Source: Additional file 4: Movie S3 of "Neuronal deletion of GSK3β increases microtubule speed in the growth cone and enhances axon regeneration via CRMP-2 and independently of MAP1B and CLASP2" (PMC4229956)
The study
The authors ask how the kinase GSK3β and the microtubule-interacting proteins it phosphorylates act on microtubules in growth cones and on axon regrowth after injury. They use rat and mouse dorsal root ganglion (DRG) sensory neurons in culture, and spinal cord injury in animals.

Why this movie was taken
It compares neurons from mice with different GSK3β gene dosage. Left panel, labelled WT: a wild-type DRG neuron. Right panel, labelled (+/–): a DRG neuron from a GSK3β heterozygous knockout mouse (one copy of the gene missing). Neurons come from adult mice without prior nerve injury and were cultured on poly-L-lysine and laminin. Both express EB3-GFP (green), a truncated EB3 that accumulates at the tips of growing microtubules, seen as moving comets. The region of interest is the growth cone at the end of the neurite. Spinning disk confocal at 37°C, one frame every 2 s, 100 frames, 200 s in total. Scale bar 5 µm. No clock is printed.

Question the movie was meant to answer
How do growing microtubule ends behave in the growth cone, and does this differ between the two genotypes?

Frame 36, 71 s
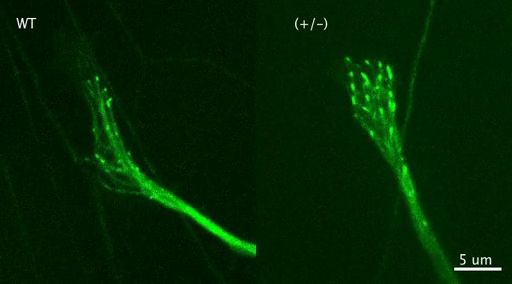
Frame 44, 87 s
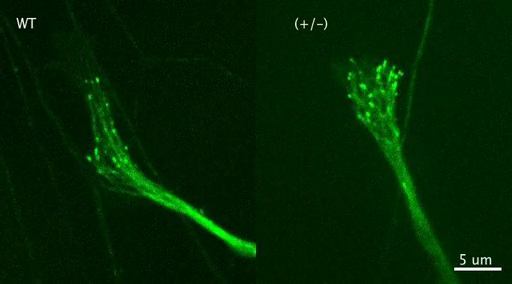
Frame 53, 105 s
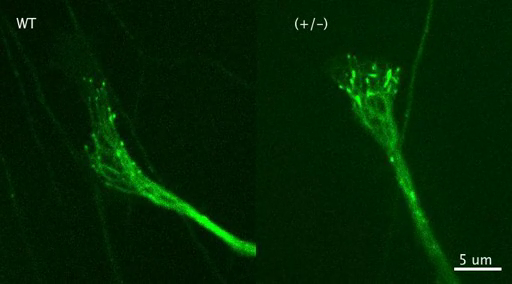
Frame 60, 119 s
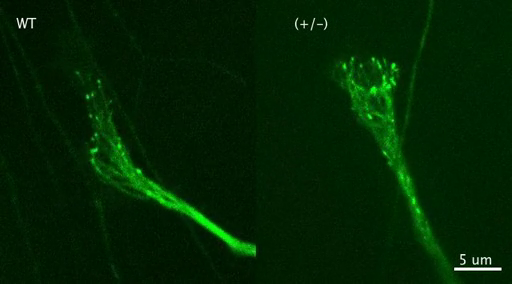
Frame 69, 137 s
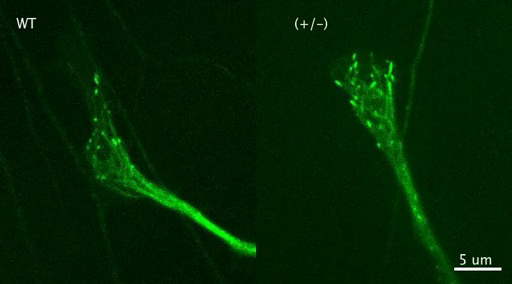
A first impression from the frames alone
Crosswise EB3 rows that hold for many seconds, then give way to forward fans, more than once. Seen: crosswise signals build from about 91 s, form a row at 97-119 s and give way to tip-pointing comets by 125 s. A crosswise row reappears at 160-170 s and is replaced by forward comets by 176-182 s. Shorter crosswise episodes occur near 28 s, 61-65 s and 147 s. Known: a single EB3-marked tip matures within seconds and actin arcs can corral microtubules, so a row lasting over 20 s needs repeated growth along the same transverse path. Inference: a cycle of trapping and release, perhaps by contractile transverse arcs, could gate delivery of microtubules to the front. Reduced GSK3β could also favour bending, but one cell cannot show this.

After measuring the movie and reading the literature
Growing microtubules file crosswise through a growth cone
In one nerve growth cone with half the normal gene dose of GSK3β, growing microtubule tips lined up crosswise for about 20 seconds, once clearly, and forward-pointing tips followed; the movie does not show a repeating trap-and-release cycle or what causes it.

What cannot be tested comes first. This is one heterozygous cone with an EB3 channel only. Actin arcs, myosin, the material of the crosswise path and any effect of GSK3β dose are all untested, and the proposed cycle failed the tests that could be run.

Growing microtubules in a growth cone mostly head for the front. Here, once, EB3-marked tips line up across the middle. A crosswise ridge exceeds its control in ten consecutive frames, 49-58 (96-114 s), against at most three in 12 column-scrambled copies; a shifted region gives runs of seven and three. The field is stable and unspliced. The evidence is persistence, not strength: single surrogate frames reach higher values, axial signal is stronger in four of the ten frames, 12 surrogates allow no p below 0.08, and the region was chosen afterwards.

Tips appear to move along the row. Kymographs show about three rightward streaks at roughly 0.06-0.11 µm/s, near the paper's plotted growth speed. Automatic tracking supports only two of five local tracks, and some signals barely moved for 8 s. A faint line occupies the place before and after (by eye). My inference is a bent or looped microtubule or bundle that successive tips follow.

The row ends with forward-pointing tips. One signal held near one height until frame 60 runs forward by frame 64, and the right side fans forward. An automatic search for fast forward runs did no better than shuffled frames, so release is not established.

"More than once" is not established. A four-frame run occurs at 26-32 s, the claimed 160-170 s row passes in one frame, and 147 s in none. No rhythm is detectable (p = 0.85).

Nor is it shown to depend on genotype. The WT cone has a four-frame crosswise run above its own surrogates, and lox/lox one of four frames. A conditioned rat neuron has a single comet turning across and then forward, though conditioning also lowers GSK3β activity. A sustained multi-comet row was seen in 0 of 4 other movies, mostly unfair tests.

The source passages read discuss speed and EB3 position, not direction; Fig. 6C appears to show this cell without comment and Figure S2 shows no row. Sideways comets are a known minority in DRG cones and GSK3β inhibition is reported to loop microtubules. What remains is one example of sideways growth persisting on one line. Decisive next step: EB3 with tubulin, F-actin and myosin II in size-matched cones of both genotypes, with and without blebbistatin.

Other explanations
1) Actomyosin arcs trap tips and release them (first reader). FOR: one signal held near y 92 over frames 43-60, then forward. AGAINST: the fast-forward search was no better than shuffled, no periodicity (p = 0.85), the row shifts slightly forward (y 94 to 88), while arcs would be expected to move rearward (established knowledge, not measured here). Actin untested. About 0.2 for any arc role; a repeating cycle about 0.04.
2) Reduced GSK3β misdirects growth. FOR: GSK3β inhibition is reported to loop microtubules in DRG growth cones. AGAINST: WT cone also has crosswise runs above its surrogates; a conditioned rat cell has one sharp turn, although conditioning also lowers GSK3β activity in this paper. One cell per genotype: cannot tell. About 0.25 as a contributor, not exclusive.
3) Chance overlap of unrelated comets. Less likely for the main row (persistence), but not excluded below p 0.08 and with a region picked afterwards; about 0.15. Likely for episodes near 64, 147 and 160-170 s.
4) Drift, bleaching, splicing: under 0.05.
5) Broad cone shape simply leaves room for sideways growth: untested, compatible with the best reading.

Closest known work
PMC6056669 (opened, passages), nearest: cultured mouse DRG growth cones with YFP-EB3; 82-88% of comets go anterograde, few sideways or backward. Same: cell type, marker, sideways minority. Left as new: only that in one cone sideways growth was persistent along one line for about 20 s.
PMC4529215 (opened, passages): looped microtubules in DRG growth cones with Wnt3a, Dvl1 or GSK3β inhibition, citing Purro 2008 for lost growth directionality. Differs: pathway activation and loops, no timed row.
PMC6225807 (opened, passages): model of microtubule coupling to retrograde flow; no transverse rows.
PMC2832753 (Purro 2008) and PMC2173029 (Schaefer 2002, filopodia and actin arcs guide microtubules): tried, not available; the latter known only by title, and it may already cover arc-held microtubules.
PMC1940000 (opening only): Dvl induces looped microtubules. PMC7563147 (listed only).

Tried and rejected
Whole-cone structure tensor and orientation fraction did not pick out the row; they are coarse, but this counts against a strong effect. Tracking gave 204 tracks but at most 6 moving mid-cone tracks per 20 s; 2 of 6 at 80-98 s and 1 of 2 at 100-118 s were sideways, the rest forward: too few and not supportive of a mainly sideways population. Fast-forward chains: 11 real against 4-18 shuffled, so no snap release is claimed. Periodicity failed (p = 0.85), though 200 s would show only a strong rhythm. Cross-movie scoring is weak because cones are narrow, tilted or dim.

